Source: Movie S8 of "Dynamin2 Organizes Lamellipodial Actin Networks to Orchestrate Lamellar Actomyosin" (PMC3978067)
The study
The authors deplete the large GTPase dynamin2 by siRNA in cultured human U2-OS osteosarcoma cells, put back normal or mutant rat dynamin2, and film live cells to test what dynamin2 does to actin and myosin networks near the cell edge.

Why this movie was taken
It compares mutant dynamin2 proteins in depleted cells. Six greyscale panels show GFP-MLC2 (myosin light chain 2, a marker of non-muscle myosin II). Top: si-control (non-targeting siRNA), si-dyn2 (depleted). Middle: depleted cells expressing dyn2-T141A (faster GTP hydrolysis) or dyn2-S61D (slower). Bottom: depleted cells expressing dyn2-ΔPRD (lacks the proline-rich domain) or dyn2-K5E5 (five lysine-to-glutamate changes in the stalk, reported to weaken actin binding). The mutants carry mCherry, not shown. Spinning-disc confocal stacks (5–7 planes, 0.4 µm apart) were taken every 10 s; playback is 190X real time. No clock or scale bar is given; 121 frames would be about 20 min if each is one time point.

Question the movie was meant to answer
How do GFP-MLC2 structures near the cell edge look and move over time in each condition, and do the mutants resemble control or depleted cells?

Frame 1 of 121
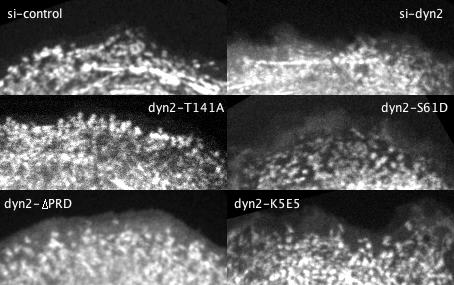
Behind the leading edge of a spreading cell, non-muscle myosin II assembles into bipolar filaments that pull on actin. GFP-MLC2 marks them: each punctum is probably one filament or a small cluster. In other work, these form near the lamellipodium–lamella boundary, ride inward on actin retrograde flow, and align and merge into contractile transverse arcs. Dynamin2, best known for membrane fission, also associates with actin. The mutants ask whether its GTPase rate, its proline-rich domain (which binds SH3 partners) or its stalk actin-binding surface matters for this organisation.

At the start, the control cell already shows that sequence in space: distinct puncta lie near the margin, and thick, bright myosin bundles run parallel to the edge behind them. The depleted cell keeps a thin bundle, but its puncta are finer and sit in a diffuse haze, with one myosin-free hole, possibly a vesicle, among them. T141A cells carry a row of myosin clusters close to the margin, with only a very faint, probably lamellipodial haze ahead and few long bundles. In S61D, ΔPRD and K5E5 cells, puncta sit behind a dim, myosin-poor rim, probably lamellipodium, and no clear arcs are seen; ΔPRD is the haziest, K5E5 the most densely punctate. These are single cells, perhaps scaled differently, and flow cannot be judged yet.

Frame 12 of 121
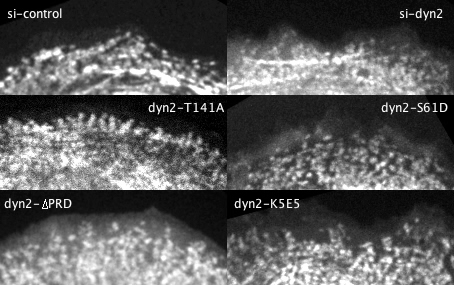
Myosin II is being carried inward by retrograde flow in every cell, roughly two minutes into the film if each frame is a time point, but at very different speeds. In the control cell, marginal puncta draw into a more continuous row parallel to the edge while the thick arcs slide slowly inward. K5E5 puncta move inward about three times as fast, ΔPRD puncta at least twice as fast and S61D puncta somewhat under twice as fast, assuming equal magnification. Their fields therefore change mainly by transport, and no long arcs form.

The depleted cell is divided. Its thin bundle stays in place, perhaps anchored by adhesions, while puncta on the far flank stream inward; the myosin-free hole drifts with the nearby network, as an object embedded in it would.

In the T141A cell, the marginal clusters hardly move and stand out as evenly spaced columns perpendicular to the edge. Myosin filaments probably accumulate along radial actin bundles, although inward stretching of clusters by flow would look similar.

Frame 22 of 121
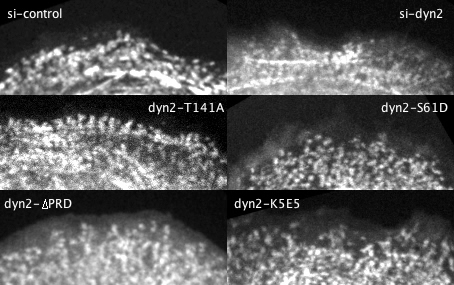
Myosin II keeps flowing inward while each cell's larger layout holds. In the control cell the thick arcs continue their slow inward slide without losing shape, and faint small puncta appear just ahead of the marginal row near its peak, probably newly assembling filaments that replace those carried back. The row itself has loosened back into separate puncta, so the continuous row I described earlier was not a lasting step toward an arc.

In the depleted cell, myosin gathers into a dense cluster at one end of its static thin bundle, beneath the indented edge. Local contraction pulling filaments together is likely, and puncta streaming in from the far flank may feed it; new assembly would look similar. The myosin-free hole is still present, farther inward and smaller.

The T141A columns keep their spacing and perpendicular orientation, arguing for a stable underlying scaffold, perhaps radial actin bundles. In S61D, ΔPRD and K5E5 cells, edges reshape, with K5E5's indentation shifting sideways, yet their puncta are swept inward faster than the control's without joining into long arcs.

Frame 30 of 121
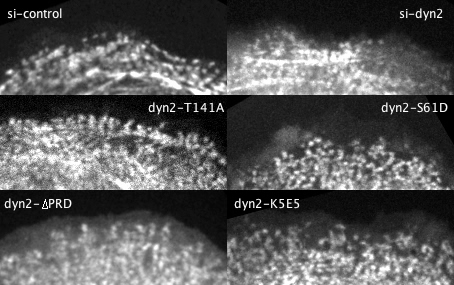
Myosin II filaments are linking up along the edge in several cells, even as flow carries individual puncta back. In the control cell, the faint puncta ahead of the marginal row brighten into a distinct new front row, supporting continued filament assembly there. On one flank of the peak, marginal puncta line up into a thin, edge-parallel chain, possibly an early arc.

In the depleted cell, the dense cluster merges with its neighbouring bundle into a longer, thicker band, so contraction into a single focus looks less likely than filaments joining along shared actin. Beyond the cluster, puncta slide inward and toward it and are poorly replaced, so that the flank has been dimming since the start; local disassembly may add to this. The myosin-free hole shrinks and fades.

In the T141A cell, a thin edge-parallel strand becomes clearer at the bases of some columns, bordering a myosin-poor zone; radial and transverse actin may be connecting there. The S61D rim swells into a rounded, diffuse bulge without puncta, probably a ruffle or bleb of thicker cytoplasm. ΔPRD puncta begin to form short radial files, and K5E5 puncta keep streaming inward, neither with long arcs.

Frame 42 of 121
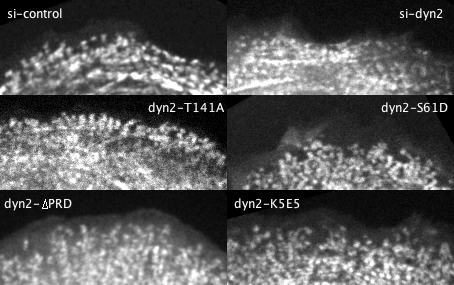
Myosin II keeps redistributing among existing structures, and the depleted cell's myosin band starts to thin. Its dense cluster stays bright for most of the interval and is only slightly weaker at the end, while a deeper, straight bundle goes on brightening gradually. Filaments probably leave one place and accumulate in another, although a shift in bundle height could contribute. Both bundles stay in place while the far flank flows inward. A thin myosin line now follows the concave edge, where cortical tension is likely. Puncta also reappear in the formerly hazy region beyond the cluster, so the loss I described there was not lasting.

In the control cell, puncta fill the zone between the front row and the thick arcs, which keep drifting slowly inward. The puncta form loose edge-parallel tiers; this fits continued assembly, with alignment still incomplete.

The T141A columns become shorter and more compact but keep their spacing, and the myosin-poor zone behind them persists, supporting a stable scaffold.

The S61D bulge sharpens into an angular, spiked sheet, favouring an actin-driven ruffle over a bleb. ΔPRD puncta extend their short radial files, while K5E5 puncta stream inward without long arcs.

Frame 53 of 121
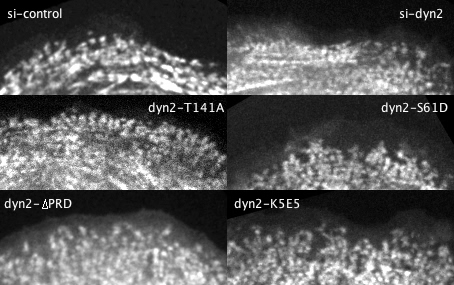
Myosin II filaments in the control cell are consolidating into arcs. On the flank beyond the peak, the loose tiers of puncta thicken and join into nearly continuous, edge-parallel bands, while the older thick arcs slide slowly inward ahead of them. This supports alignment and merging along transverse actin during slow flow, though filaments could also be added in place.

The T141A cell extends a faint, low-myosin protrusion ahead of its columns in the second half of the interval, probably lamellipodium. The columns become dimmer and less sharply separated, and puncta partly fill the myosin-poor zone behind them as the strand at their bases fades. The scaffold is therefore less stable than I proposed.

In the depleted cell, a diffuse rim broadens beside the indentation, probably a ruffle or lamellipodium. Thin parallel bundles persist without moving behind it, the dense cluster dims further, and the myosin line along the concave edge weakens.

The S61D spiked ruffle flattens into a faint sheet; myosin does not follow it but drifts back, and the front of the punctate zone retreats. K5E5 puncta gather into clumps that are swept inward, while ΔPRD puncta flow back along short radial files; neither builds long arcs.

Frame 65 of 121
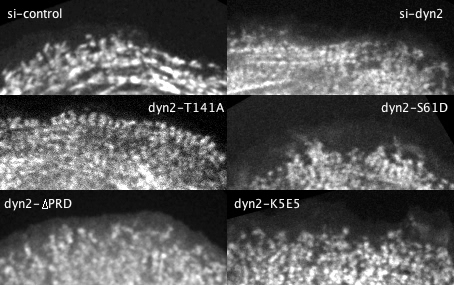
Myosin II in the control cell keeps building its arc system while the whole of it moves. On the flank, the outermost puncta fuse further into a near-continuous edge-parallel chain as the thick arcs behind continue their slow inward slide, so filaments seem to join or be added before flow carries them out of the zone.

In the T141A cell, the columns shorten into compact, evenly spaced clusters in a single marginal row, and the faint protrusion ahead fades. Their spacing is sharp again, so I overstated the scaffold's loss: its myosin load varies more than its periodicity, perhaps because radial actin bundles persist.

The depleted cell's indentation becomes shallower as the neighbouring diffuse rim dims, consistent with ruffle withdrawal. The thin parallel bundles remain in place, but do not thicken into arcs.

K5E5 clumps give way to an even field as inward flow brings in new puncta, while a folded ruffle rises at one side late in the interval. S61D sends up fine spikes and curved ridges, probably actin-driven ruffling, while its puncta converge inward from both flanks and leave a widening myosin-poor rim. ΔPRD puncta form only a short, faint edge-parallel chain at the front of a radially grained field.

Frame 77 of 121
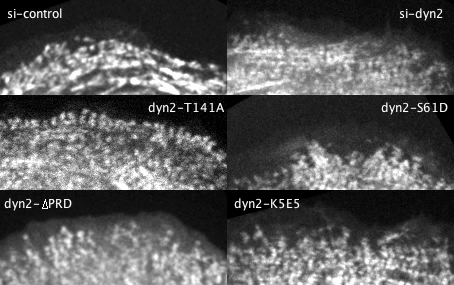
Myosin II keeps realigning locally, but only the control cell maintains thick arcs. These go on sliding slowly inward as a coherent set, while small puncta continue to appear ahead of the front row near the peak, probably newly assembled filaments that replenish the system.

In the T141A cell, thin edge-parallel strands sharpen early behind part of the marginal row, and the clusters at its bulge lengthen again into short columns. Filaments probably load onto both radial and transverse actin, without bundling into thick arcs.

The depleted cell pushes a faint, spiked sheet out beyond its shallow indentation, probably actin-driven, while the thin bundles behind lose contrast and look more beaded. Myosin may be leaving them, or they may be shifting in height.

The K5E5 ruffle sinks back toward the myosin zone, where a short oblique streak appears; this could be aligned filaments or simply a thicker fold. Deeper in, a myosin-free gap with a bright border rides inward on the flow. S61D's spikes and ridges fade, and convergent flow leaves two myosin mounds behind a broad, myosin-poor rim that little new myosin has refilled. ΔPRD's short chain breaks up into clusters, so it was not a stable early arc.

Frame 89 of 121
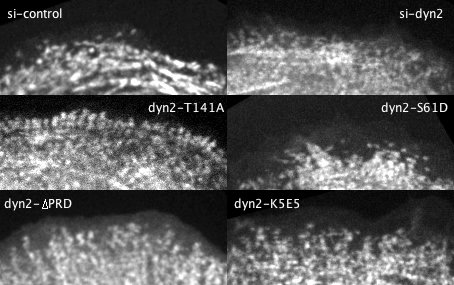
Myosin II filaments keep being added at the front of the control network while the older arcs drift slowly inward. Puncta ahead of its peak brighten and new ones appear farther out and along the near flank, probably assembling in an advancing lamella. Arcs on the far flank stay continuous.

In the T141A cell, the columns at the bulge stay elongated and regular, while myosin gathers into a dense patch beside the thin strands at their bases. Local contraction or added filaments could produce this; no thick arc results.

The depleted cell's spiked sheet fades as puncta gather into a dense stretch at one end of its thin bundle. The bundle's straight part does not recover its contrast, although the deeper bundle does, so myosin is concentrating unevenly. In S61D, puncta project from the mounds as short, ragged files, perhaps along radial actin, as the central front retreats further. ΔPRD keeps narrow myosin-poor gaps perpendicular to the edge, so that its puncta flow back with a radial grain. K5E5's oblique streak vanishes early, favouring a transient fold over a stable bundle, and a faint new ruffle rises nearby; its deep, bright-bordered gap continues inward.

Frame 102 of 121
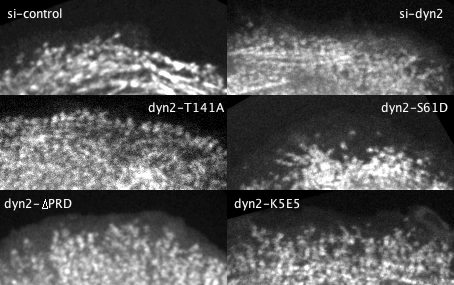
Myosin II assembly now reaches farther forward in two cells, but organises differently behind the front. In the control cell, puncta ahead of the peak line up into a short oblique chain joining the older network, while far-flank arcs thicken, stay continuous and move slowly inward. New filaments probably link along shared actin before being drawn into arcs.

In the S61D cell, isolated puncta appear in the formerly myosin-poor rim and the radial files become clearer. This is the first clear refilling after the long retreat of its central myosin front, suggesting forward assembly without alignment into arcs.

The T141A columns at the bulge shorten and blur, while the patch behind them weakens but remains visible. The depleted cell's dense stretch thins a little, leaving thin parallel bundles that stand out more clearly but do not thicken.

ΔPRD's radial gaps partly fill, but its radial grain does not disappear. K5E5's ruffle curls into a loop, probably a folding membrane sheet. The short bright streak deep in its field is the border of the inward-moving gap and now nears the edge of the view; aligned filaments are possible there, but no extended arc system forms.

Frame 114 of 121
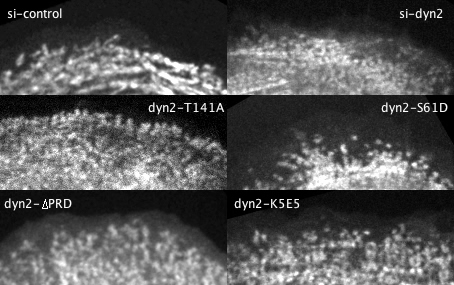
Myosin II in the control cell is becoming more filamentous within a network that already exists. Beaded puncta behind the peak elongate into smoother strands continuous with the far-flank arcs, which keep their shape as they drift slowly inward, while near-flank puncta lengthen obliquely and a gap opens between them and the peak. Filaments are probably joining along shared actin, with local contraction perhaps parting the near flank.

The depleted cell loses myosin from a wedge behind its far margin, leaving a thin edge-parallel strand at its outer border. Puncta there slide rapidly inward and toward the cell's middle and crowd on the wedge's inner side, so inward transport outpaces replacement; no thick arc forms.

The T141A clusters sharpen and the myosin-poor zone behind them widens, so their spacing again outlasts changes in load; the dense patch fades as a faint edge-parallel strand takes shape near it. In S61D, some flank files separate into puncta while a new radial column grows in the central gap, and the two mounds connect through a broad, finely striated edge-parallel band. K5E5's looped ruffle vanishes and flow carries its deep streak out of view, while puncta form a short edge-parallel row. ΔPRD stays punctate with a radial grain.

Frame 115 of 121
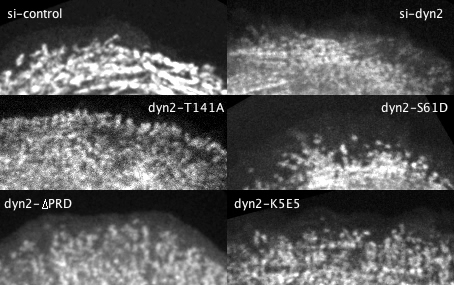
Myosin II keeps essentially the same organisation in all six cells over this single step, about 10 s if each frame is a time point. The control network brightens abruptly, but its arcs, front puncta and oblique chain stay in place, and the dim rim ahead of them brightens too. A burst of filament assembly should favour particular sites and is unlikely to raise the whole cell's signal this fast, so a change in exposure or display scaling is the likelier cause. The arcs look wider only as their brightest parts saturate, so this is not evidence of merging.

The T141A clusters keep their spacing, with only grain-level flicker behind them. The depleted cell's thin bundles and myosin-poor wedge, S61D's mounds, and the punctate ΔPRD and K5E5 fields also hold. Rearrangement of these networks is therefore slow compared with one step, taking many frames to become visible.

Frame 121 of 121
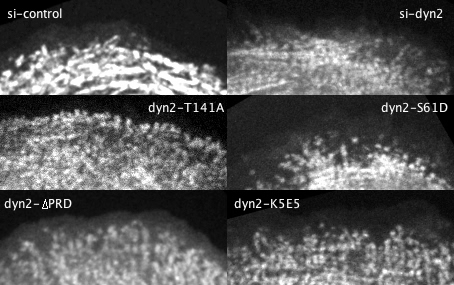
Myosin II ends the movie organised much as before, with local loading onto existing networks over roughly the last minute. In the T141A cell, an edge-parallel strand behind the marginal clusters sharpens gradually and lasts to the end, so filaments are probably aligning along transverse actin. A short oblique streak deeper in appears midway, then weakens. The clusters keep their spacing, and no thick arc forms.

The control cell's arcs shift inward only slightly while its dim rim becomes more ragged ahead of the peak, probably through lamellipodial remodelling. ΔPRD's myosin-poor rim becomes scalloped over radially grained puncta. K5E5's rim reaches farther forward on one side, and a short edge-parallel row and gap show among its puncta. The depleted cell keeps its thin bundles, and S61D its mounds, front puncta and broad band, with a radial column between them.

Across the movie, only the control cell sustains thick, continuous arcs, and these travel inward slowly, by about one arc spacing. Puncta move inward about three times as fast in K5E5 and roughly twice as fast in ΔPRD and S61D. T141A keeps a nearly stationary, regular marginal row, but none of the mutant cells matches control. With one cell per condition, this suggests, rather than proves, that dynamin2's GTPase cycle, proline-rich domain and stalk all contribute.

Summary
Non-muscle myosin II assembles into small filaments behind the lamellipodium, flows inward with actin, and can link into contractile arcs parallel to the edge. Times assume one frame per 10 s; speed comparisons assume equal magnification.

The control cell starts with thick arcs behind marginal puncta. New puncta appear ahead of the margin by about 3.5–5 min. Far-flank puncta join into near-continuous bands by 9–11 min and thicken until about 17 min. The arcs slide steadily inward, by about one arc spacing over the film. The sudden brightening at 19 min is display or exposure scaling.

The depleted cell forms a dense myosin band by 5 min, which fades gradually until about 12 min. Its thin bundles stay almost fixed while its far flank streams inward, and no thick arcs form.

T141A clusters alternate between columns and compact spots in a nearly stationary marginal row that creeps outward in places; myosin behind it flows inward, with only thin strands. S61D puncta converge from both flanks into mounds as the central front retreats, until puncta refill the rim from about 16 min. ΔPRD puncta flow inward with a persistent radial grain. K5E5 puncta flow fastest, about three times the control speed. K5E5 and S61D edges ruffle repeatedly.

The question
The movie answers much of it for these single cells. Only the control cell sustains thick, continuous arcs (frames 1, 65, 102), and they flow slowly. K5E5, ΔPRD and S61D remain punctate and arc-poor, with inward flow roughly three, two and two times control. In this they resemble the depleted cell of the study's Movie S1, where scattered puncta flow several times faster than in its control; these mutants therefore appear not to restore normal organisation. The depleted cell shown here is mixed: pinned thin bundles, with a fast, punctate flank. T141A is intermediate: its margin is as slow as control or slower, but its interior is often faster and builds no thick arcs (30, 65, 121).

One cell per condition, noisy T141A data, uncertain magnification and no wild-type rescue panel prevent firm conclusions about each domain.

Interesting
1. Fast flow goes with missing arcs: K5E5, ΔPRD and S61D puncta sweep inward without joining (frames 1–121), while control filaments merge during slow flow. Flow may carry filaments away before they link, or weak crosslinking may cause both. Disorder alone need not speed flow: in LUZP1 knockout cells, arcs fail to fuse yet move more slowly (PMC11335285). I am confident in the speed ranking for these cells, not in the cause. Tracking actin, myosin and paxillin together in many cells, with mild Rho-kinase inhibition, would help.

2. T141A clusters keep a similar typical spacing while length, brightness and exact positions change; the pattern loses half its similarity in about 4 min (frames 30, 65, 121). Radial actin bundles or adhesions may template myosin loading. Confidence is moderate for the spacing, low for the cause. Imaging F-actin and paxillin beside GFP-MLC2 would test this.

3. S61D myosin condenses into mounds by convergent flow with poor refilling at the front, then forms radial files, a central column and a finely striated transverse band (frames 30, 77, 102, 121). Slower GTP hydrolysis might delay new filament assembly, or the cell may simply be contracting. Confidence is high for the retreat, low for its link to the mutation. Repeated cells and separate measurements of punctum birth and flow would help.

